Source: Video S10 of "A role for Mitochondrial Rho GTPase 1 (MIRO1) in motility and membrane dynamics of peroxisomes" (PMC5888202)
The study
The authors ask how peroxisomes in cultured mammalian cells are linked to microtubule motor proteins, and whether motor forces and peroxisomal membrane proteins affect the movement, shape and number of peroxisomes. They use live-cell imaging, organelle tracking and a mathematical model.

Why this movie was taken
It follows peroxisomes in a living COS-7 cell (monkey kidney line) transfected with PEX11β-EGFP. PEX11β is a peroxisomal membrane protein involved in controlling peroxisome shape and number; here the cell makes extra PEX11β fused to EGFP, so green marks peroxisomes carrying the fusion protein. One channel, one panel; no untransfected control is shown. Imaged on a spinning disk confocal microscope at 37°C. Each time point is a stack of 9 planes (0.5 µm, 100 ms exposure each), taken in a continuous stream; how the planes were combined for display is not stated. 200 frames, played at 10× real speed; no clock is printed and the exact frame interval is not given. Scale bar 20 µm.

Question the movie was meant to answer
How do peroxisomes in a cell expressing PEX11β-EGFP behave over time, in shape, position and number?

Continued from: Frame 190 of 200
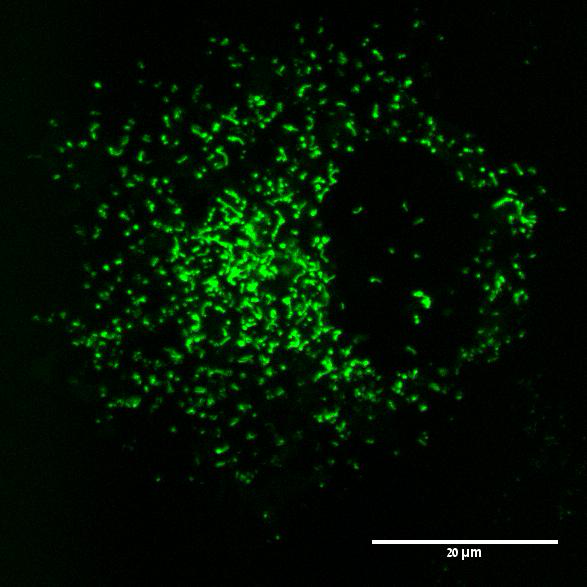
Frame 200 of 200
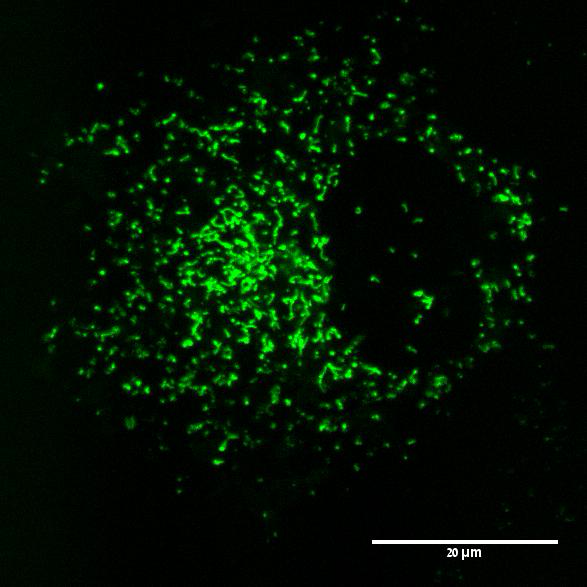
The peroxisomes end the movie still rearranging around a persistent juxtanuclear core. On its upper flank, the parallel strands give way early to an angular loop that lasts most of these ~10 s. This could be a bent tubule, but several overlapping organelles are as likely. The adjacent curved tubule flexes and stays several micrometres long without breaking. In the outer cytoplasm above the core, rods line up late into a wavy chain about 6–7 µm long, probably along a shared microtubule or bundle.

Over the nucleus, a rod becomes a round spot in place, again fitting tilting. The two neighbouring bodies there stay in contact, and the runner's remaining body stays compact and confined, still with about 60% of the signal it carried before it split.

Over roughly 200 s, motor pulling and cytoskeletal movement seem to reposition and bend PEX11β-EGFP peroxisomes far more readily than they divide them. One probable scission, of the isolated runner, was traced among hundreds of organelles, and abundance showed no clear change, consistent with multiplication over longer times. Without a control in the movie, PEX11β's own effect cannot be judged.

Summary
Peroxisomes are membrane organelles that microtubule motors can carry and local tethers can hold, while PEX11β shapes their membrane. This cell contains hundreds of PEX11β-EGFP-positive round bodies, rods and tubules, crowded beside the nucleus, probably around the centrosome. Times are estimates: at about 1 s per stack, the movie lasts roughly 200 s. Throughout, the outer peroxisomes reshuffle within seconds, while those over the nucleus pivot within about 2 µm of where they began. One rod makes a directed run of nearly 6 µm at up to about 2 µm/s (frames 31–36), probably on a microtubule, then stays confined and alternates between extended and compact forms. At about frame 137 it puts out a dim tail, which separates by about frame 141–145; the remaining body keeps roughly 60% of its previously steady signal to the end, so this is a probable scission. Files of peroxisomes repeatedly form and scatter (frames 89–200). A thin tubule in the outer cytoplasm is held in one place from the start to at least frame 118. The juxtanuclear core persists; total signal falls by about a fifth, probably by bleaching, but the core's share and the spread of signal around it hardly change. Motor pulling and tethering were inferred, not imaged.

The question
The movie answers partly. On position, it is fairly clear: the overall distribution persists, most peroxisomes that can be followed move locally, and long directed runs are rare among them. On shape, elongated and round forms coexist throughout; two tubules last for 100 s or more, while other length changes come partly from tilting or from neighbours touching. A companion COS-7 cell labelled with EGFP-SKL has mostly round peroxisomes (about 15% of separable objects longer than 1.2 µm, against about a third here), which fits elongation by extra PEX11β; but the marker differs and there is one cell of each, so this only suggests it. On number, one probable scission was traced and abundance shows no clear change; overlap in the core and unmatched outer organelles could hide others. Multiplication over hours is untested.

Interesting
1. Peroxisomes over the nucleus barely travel while outer ones rearrange (frames 1–200): after 10 s the pattern over the nucleus is almost unchanged, that of the core mostly so, and that of the outer cytoplasm largely lost. The thin space over the nucleus may confine them, or contacts with the ER or nuclear envelope may hold them. The difference is clear; the cause is a guess. Test: image ER and microtubules together, and deplete ACBD5 or VAPB.

2. The isolated runner cycles between a compact body and a body with a tail, which points outward during the run and later inward, with constant signal for about 100 s; only then does a new tail come off with about 40% of it (frames 36–145). Repeated pulling may extend the membrane many times before division machinery cuts it. Confidence is fairly high for the split and low for the mechanism; two attached peroxisomes coming apart would look similar. Test: image DRP1 or MFF with PEX11β in fast volumes, with nocodazole or motor inhibition.

3. Peroxisomes line up in files several micrometres long that disperse within seconds (frames 89, 109, 146, 200). They may share microtubules or be swept by bending ones. Confidence is moderate that the files form, but chance alignment remains possible. Test: label microtubules and compare alignment with randomised positions.

